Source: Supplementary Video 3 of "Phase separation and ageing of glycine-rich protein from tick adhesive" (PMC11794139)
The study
Hard ticks secrete a protein-rich saliva that hardens into a cement cone holding them to the host. The authors chemically synthesize one salivary protein of Ixodes scapularis (mature form, 77 amino acids, called tick-GRP77) and study its physical behaviour in vitro, including its response to salts.

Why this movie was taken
It tests the protein's response to phosphate salt under laminar flow, where streams run side by side and mix only by diffusion. No cells are present. In a microfluidic flow-focusing device (channel height 20 µm), an inner stream of 63 µM tick-GRP77 in Milli-Q water meets two outer streams of 2 M Na2HPO4 (10 mM Tris-Cl, pH 7.4). Green is tick-GRP77 labelled with Oregon Green 488, 5 mol% of the protein, so it shows where the protein is. Single fluorescence view; the printed clock runs from 0 to 307.50 s. Scale bar 20 µm.

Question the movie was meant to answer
How is the labelled protein distributed when the protein and salt streams flow side by side, and does this change with time or position along the channel?

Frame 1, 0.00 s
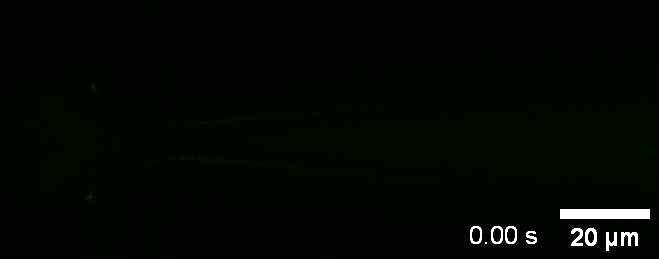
Tick-GRP77 is one component of the saliva that a hard tick secrete as a fluid and that then sets into a cement cone anchoring it in host skin. Glycine-rich chains like this are usually flexible and poorly folded, and in other such proteins, strongly hydrating salts like phosphate favour contacts between chains over contacts with water, driving condensation or aggregation. Here salt-free protein flows between two streams of concentrated phosphate. Because the streams mix only by diffusion, small phosphate ions should enter the protein stream faster than the 77-residue chains leave it, so distance downstream acts roughly as exposure time. The experiment asks whether the protein stays dissolved and spreads, or gathers where it meets salt.

At time zero, little labelled protein is detectable. The signal is barely above background, but two thin, faint lines begin just past the presumed junction and diverge slightly along the channel, probably marking the two protein–phosphate boundaries. This hints that some protein is already enriched there, although stray light or protein stuck to a surface could look similar. Two specks flanking the inlet are probably protein deposited at the junction corners. No droplets or solid can be identified yet.

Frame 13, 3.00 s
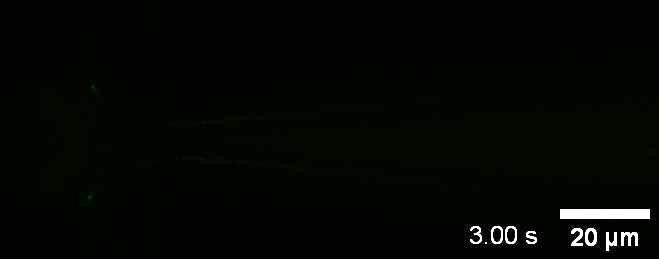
Tick-GRP77 did not visibly redistribute over these 3 s. The two faint lines stay in the same place and keep the same slight spread downstream, and their small breaks and changes in brightness are no larger than frame-to-frame flicker. No labelled droplets or strands can be seen forming or moving along the channel.

The lack of change is still informative. Near the junction the lines are only about 7–8 µm apart, and phosphate ions typically diffuse a few micrometres in tens of milliseconds. The salt gradient has therefore probably already settled into a steady profile, with flow renewing both protein and salt at each position. A stable line could be protein continually replaced as it passes through the boundary, or a thin layer already held in place; this signal cannot separate the two. The specks at the junction corners also stay put, which fits attached protein, but they show no clear growth.

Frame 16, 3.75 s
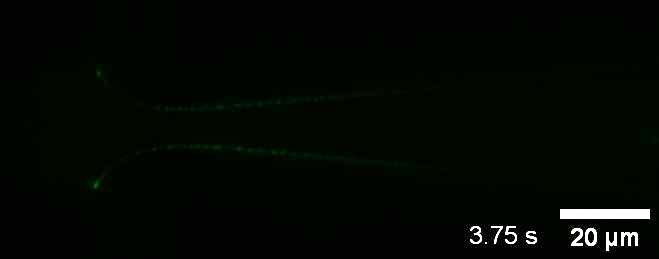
Tick-GRP77 is now clearly concentrated along both protein–phosphate boundaries. Each line can be traced from a junction corner, curving inward and then running about 75 µm downstream before fading, while the protein stream between them stays near background. Dissolved protein alone should fill that stream, so the enrichment suggests that phosphate is driving chains to condense or aggregate where they first meet it. The uneven, beaded signal could be small assemblies, but it is too coarse to distinguish droplets from solid or to show them moving.

The timing is less certain: both corner specks shifted together by about 3 µm, so the field or device moved, and a focus change could account for much of this sudden brightening. Downstream fading could reflect less protein held there, a broader salt gradient or poorer focus. The specks now look like the upstream ends of the boundaries, at first contact with salt, rather than the separate deposits I suggested earlier.

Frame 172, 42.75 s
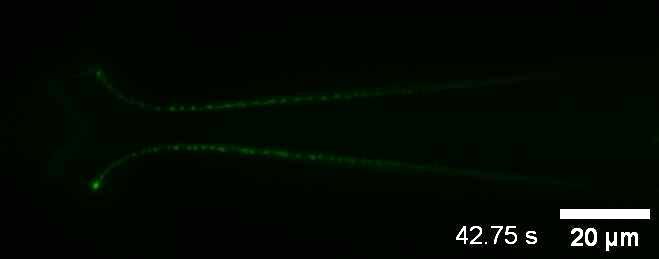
Tick-GRP77 is now accumulating along both phosphate boundaries. Over 39 s the enriched layers brighten gradually, to roughly four times their earlier signal above background, and their detectable reach from the junction corners grows from about 75 to just over 100 µm. The boundaries and corner specks stay in place, so refocusing or drift is a poor explanation for this slow rise, although it may still explain the earlier jump.

The condensed protein is not completely still. The bright patches that can be followed all creep downstream, typically about 1 µm and at most about 2 µm in this time. Protein carried freely by the stream should leave the view far sooner, so the patches are probably held back by the channel floor or ceiling and dragged slowly along it. The salt gradient should have settled long before, so the rise suggests that flow keeps feeding protein to this retained material, though a slowly rising protein supply could look similar. The apparent lengthening need not be growth at a tip: dimmer downstream protein may simply be crossing the detection limit. The layers remain thin, and the central stream stays near background.

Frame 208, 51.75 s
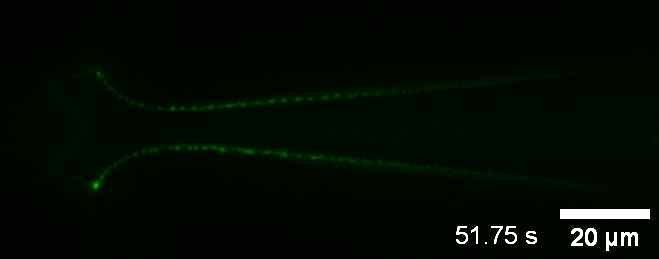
Tick-GRP77 keeps collecting along the two phosphate boundaries, with a small gain of roughly 10–25% along most of each layer over these 9 s. The slow accumulation therefore continues without a pause. The faint downstream ends gain and lose a few micrometres from moment to moment, and the central stream remains near background.

The bright patches almost hold their places, but not quite: most shift downstream by a few tenths of a micrometre, continuing the earlier creep. Droplets or particles carried freely by the flow should have crossed the view, so this supports a held layer, probably of protein-rich material touching the channel floor or ceiling or linked to the corners. The slow, shared downstream direction suggests that the flow drags on it. Creep on this scale shows retention but not hardening; a viscous, wall-wetting liquid or a weak gel could both move this way.

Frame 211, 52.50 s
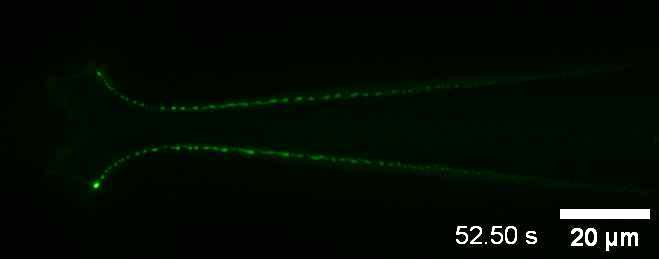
Tick-GRP77 remains condensed along the same two boundaries, and no new deposition can be established in this 0.75 s. Both layers become about a quarter brighter at once along most of their length, slightly narrower and sharper, and their detectable reach grows to about 120 µm from the corners. The corner specks and brighter patches hold their places, so the newly visible stretches are probably existing faint protein made detectable. Such sudden sharpening fits refocusing or a video-compression refresh, which could also explain part of the earlier jump at 3.75 s.

The sharper view shows where the protein goes. Much of each layer is a string of separate spots roughly 2 µm apart, on the curved, level and slanted stretches alike, so they are probably real protein-rich assemblies, although their shape is not resolved. The layers separate from roughly 9 µm near the junction to about 27 µm downstream, along nearly straight paths. Diffusive spreading should slow with distance, so the layers more likely follow boundaries set by the widening inner stream. A very faint haze between them, with less outside, suggests that dilute dissolved protein persists in the centre, where phosphate is probably still too low to condense it.

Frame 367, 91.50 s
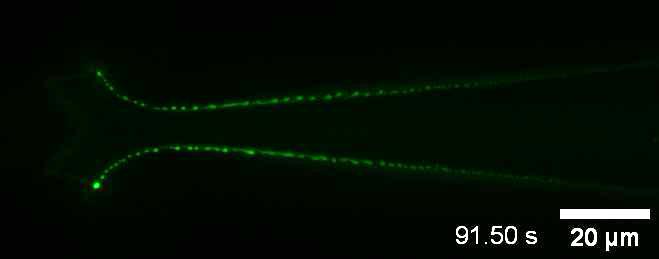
Tick-GRP77 keeps building up along both phosphate boundaries, gradually and without another sudden jump. Over 39 s the layers brighten by more than half along their whole length, the corner deposit at first contact with salt intensifies, and faint signal along at least one boundary now reaches the edge of the view, about 125 µm downstream. This supports slow retention of condensed protein fed by flow, although a rising protein supply or gradual focus drift remains possible.

The spots of protein brighten and creep downstream, mostly by about 0.2 µm and at most about 0.8 µm, slower than in the first minute. Near the dimmer corner two neighbouring spots close up and become one, so the assemblies can move and join. The layers' spacing is nearly unchanged, about 9 µm near the junction and 27 µm downstream, so the salt boundary still seems to set where protein gathers, with no sign that the deposit is blocking or diverting flow. Downstream, a soft glow develops beside the sharp line, mainly toward the salt. It could be protein escaping outward, but out-of-focus condensed protein at other depths of the 20 µm channel is at least as likely. The protein stream stays dim, with no visible droplets.

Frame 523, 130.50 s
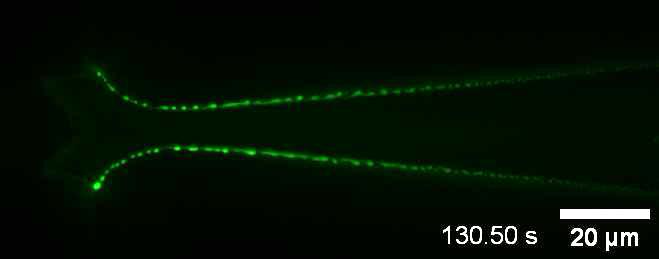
Tick-GRP77 continues to collect along both phosphate boundaries, gradually over the whole 39 s and by roughly 35–50%. The gain runs along the full length of each layer, and protein can now be traced along both boundaries to the edge of the view. Because existing stretches brighten without an advancing tip, condensed protein is probably being added everywhere along the layer. Enough protein apparently passes the upstream deposit to keep feeding the downstream part.

The assemblies also coarsen. Many creep downstream by a few tenths of a micrometre, the fastest by about 1 µm, while others, especially at the throat, stay put; in both layers moving spots catch up with slower neighbours and join into larger spots or short streaks. This suggests that they are soft enough to slide and stick, with some pinned more firmly than others. The bright corner deposit enlarges too. The boundaries shift outward by no more than about 0.1 µm and do not visibly thicken. The soft glow beside the layers strengthens with them, which fits condensed protein at other depths or scattered light better than protein newly escaping. The central haze also rises slightly; glare from the layers explains part of this, and a modest increase in protein supply remains possible.

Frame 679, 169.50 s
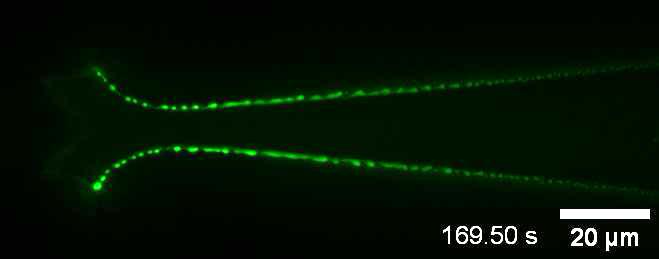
Tick-GRP77 keeps accumulating along both phosphate boundaries, steadily and by about 40% over these 39 s, from the throat to the faint downstream ends. The central stream shows no comparable rise, so retention of protein at the boundary explains the growth better than a richer supply, though focus drift is not excluded.

The assemblies can be followed throughout. Those at the throat brighten where they are, while others, near the corners and farther downstream, creep along the layer by up to about 0.8 µm and merge with the next spot. The two boundaries therefore carry fewer, larger patches along parts of their length. Freely flowing droplets would be carried away, and a rigid solid would not slide and join, so the material is probably a very viscous or gel-like condensate pinned at some points and dragged by flow at others. It does not visibly round up. Its exact state remains unproven, because the spots are barely larger than the optical blur. The boundaries spread apart by only about 0.1–0.2 µm, so the deposit still does not visibly redirect the flow.

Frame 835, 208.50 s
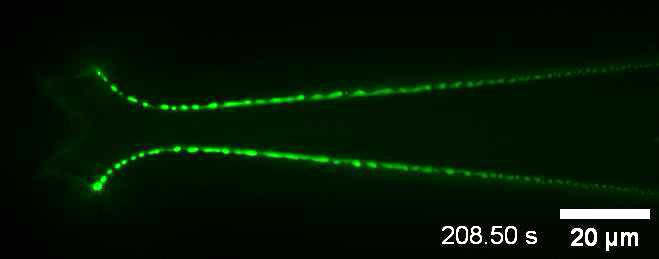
Tick-GRP77 keeps adding to the layers along both phosphate boundaries, steadily and without a jump, by about 25–40% over these 39 s. The proportional gain is largest downstream, where the layers were faintest.

The dim gaps between patches close partly because the patches come together. On the curved stretch below the dimmer corner, one spot slides into its neighbour and the pair becomes a single patch at about 186 s; downstream, several more creep up to about 1 µm and run into slower ones in both layers. The joined pair near the corner stays elongated for the remaining 20 s. That fits a very viscous, gel-like or surface-pinned condensate better than a runny liquid, which would round up quickly at this size. New protein probably also deposits between the patches, since the whole layer brightens.

The layers do not visibly widen into either stream. Growth probably needs protein arriving from the inside and phosphate from the outside, and so stays confined to where the two overlap. Protein signal still falls off downstream, perhaps because the salt gradient is broader there or upstream deposition has removed some protein. Neither layer breaks away.

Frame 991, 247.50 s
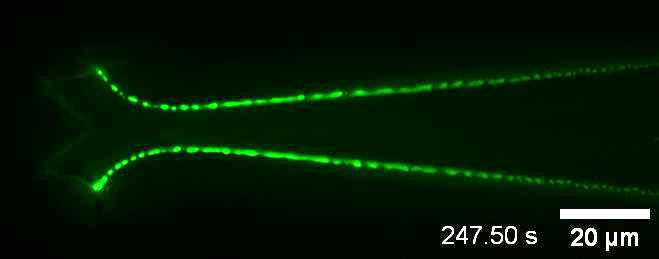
Tick-GRP77 continues to collect at both phosphate boundaries. Over these 39 s the layers gain about 20% near the throat and more than a third at their faint downstream ends, so flow is probably still adding protein to material already held there. Parts of the layers nearer the corners now reach the top of the display range, which hides some of their growth.

The brighter corner deposit has enlarged by about a quarter and now runs into the first beads of its layer. That suggests that protein is still condensing at first contact with salt, where the gradient is steepest, although glare around so bright a spot could exaggerate the change. Faint outlines upstream of the corners also become a little clearer; these may be inlet walls carrying adsorbed protein or lit by scattered light.

The assemblies have nearly stopped moving close to the throat, but some farther downstream still creep by a few tenths of a micrometre and join their neighbours. The pair that merged near the dimmer corner is still elongated after about a minute, which strengthens the case for a sluggish or pinned material. No patch detaches. After about four minutes the deposit still does not visibly divert the streams, perhaps because it occupies only part of the channel depth, which this single view cannot resolve.

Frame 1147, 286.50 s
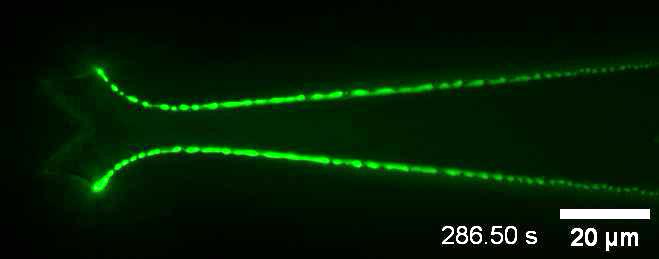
Tick-GRP77 is still being added to both boundary layers. Over these 39 s the downstream layers brighten by about a quarter to a third, while the stretches nearer the corners seem to gain less, partly because much of their signal is now at the top of the display range. Flow is therefore probably still delivering protein to where phosphate condenses it, and at least some of that protein stays. No plateau has been reached where growth can still be measured.

Both corner deposits enlarge and become drawn out into the first beads of their layers, so the anchored material at first salt contact is now continuous with the layer downstream. Elsewhere the patches scarcely move, apart from slight creep downstream, and a few remaining gaps close. Motion has slowed while deposition continues, as expected if joined, thicker material grips the surface more strongly or has stiffened with age; the movie cannot separate these.

The central haze also extends slightly farther downstream. Signal rises outside the layers as well, so glare from the brightening layers is a likely cause, though a little more dissolved protein is possible. The layers' paths show no diversion of the streams.

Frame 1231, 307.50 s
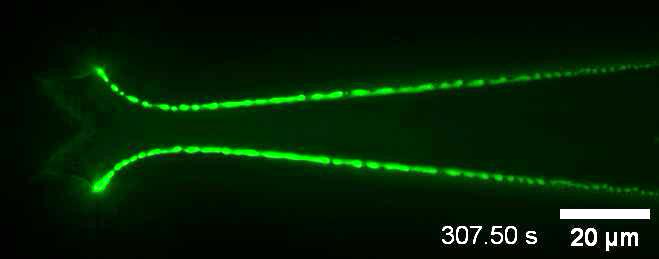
Tick-GRP77 stays concentrated in the two layers at the phosphate boundaries and is still accumulating. Over these last 21 s the faint downstream ends gain about 13%, at much the same rate as during the preceding 39 s, so deposition is not slowing where it can be measured. Nearer the corners much of the signal is at the top of the display range and can show little further change. A few dim gaps fill and neighbouring patches look more continuous, with almost no further creep. The central haze reaches slightly farther downstream, in blocky steps, and glare from the bright layers probably contributes.

Over five minutes, the protein has gathered where it meets salt, most strongly from first contact to some 50 µm downstream and more weakly beyond, as spots that grew, crept downstream and joined into larger, elongated patches. Phosphate-driven condensation with retention is the likeliest explanation, although no salt-free comparison is shown. The dim centre need not be empty: dissolved protein would look faint beside such concentrated layers. Slow creep and merging without rounding point to soft but very sluggish or pinned material. How closely it resembles setting cement remains unresolved.

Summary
Tick-GRP77 enters as salt-free solution between two phosphate streams. The ions probably diffuse into the protein stream faster than the chains leave it, setting up a steady gradient at each boundary. In an unstructured spider-silk protein, concentrated phosphate also triggers assembly into particles (PMC13051846), so condensation is the likeliest process here.

At 0 s, only faint lines and two corner specks mark the boundaries. At 3.75 s both boundaries brighten suddenly as the view shifts, so refocusing may contribute, as refocusing or video compression may at 52.50 s. Between these jumps and afterwards, protein signal rises steadily to the end: the layers are detectable for just over 100 µm at 42.75 s and reach the edge of view on at least one side by 91.50 s. Downstream growth has not slowed by 307.50 s; nearer the corners, saturation hides it.

The layers are strings of small assemblies that change as they grow. They creep downstream, about 1 µm over the first 39 s after 3.75 s and progressively less later, and neighbours merge into larger, elongated patches. The gradient should settle far faster than this, so condensed protein is probably retained while flow supplies more. The layers nearly keep their course, about 9–10 µm apart at the throat and 27–28 µm downstream, spreading by less than 1 µm. No visible part detaches.

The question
The labelled protein is not evenly distributed across its stream. It concentrates in two narrow layers where protein meets phosphate, while the centre stays dim and the salt streams are usually darker still. The signal strengthens over five minutes (42.75, 91.50, 208.50 and 307.50 s) almost without the layers shifting sideways. Along the channel, it is strong from the corners to about 50 µm downstream and weakens beyond, as the layers diverge.

The movie answers the distribution question clearly, and the time course mostly, because sudden jumps make the early increase unreliable and saturation hides part of the late one. It answers mechanism and material state only partly: no salt-free or other-salt comparison is shown. Creep and merging argue against a rigid solid, but viscous liquid and gel cannot be distinguished.

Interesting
1. The assemblies creep and merge but do not round up. Two spots near the dimmer corner join at about 186 s and are still elongated two minutes later. In the same paper's Supplementary Video 2, two larger free condensates formed in PBS fuse and become round within about 10 s. Phosphate, flow or wall pinning could explain the difference. In Supplementary Video 5, a half-hour-old condensate made with 1 M phosphate regains only about half its bleached signal in 5 min, which fits sluggish material. Creep and merging are clear; the material state is moderate confidence. Finer sampling, confocal sections and bleaching a layer in the device would test it.

2. The corner deposits strengthen, one more than the other, and late on extend into the first beads of their layers. Surfaces at first salt contact may nucleate and anchor condensed protein, perhaps as host tissue could anchor cement. Growth is clear, but surface nucleation is a guess. Changing the wall coating, then stopping the protein supply, would test anchoring and reversibility.

3. The protein stream is surprisingly dim, and its late rise is largely matched by glare outside the layers. Contrast with concentrated layers may suffice, but Oregon Green 488 responds to acid pH (PMC4194361), so unbuffered protein solution could be partly quenched and brighten on meeting buffer. That cannot readily explain the slow rise. Confidence is low; test buffered protein, free dye and a pH-insensitive label.

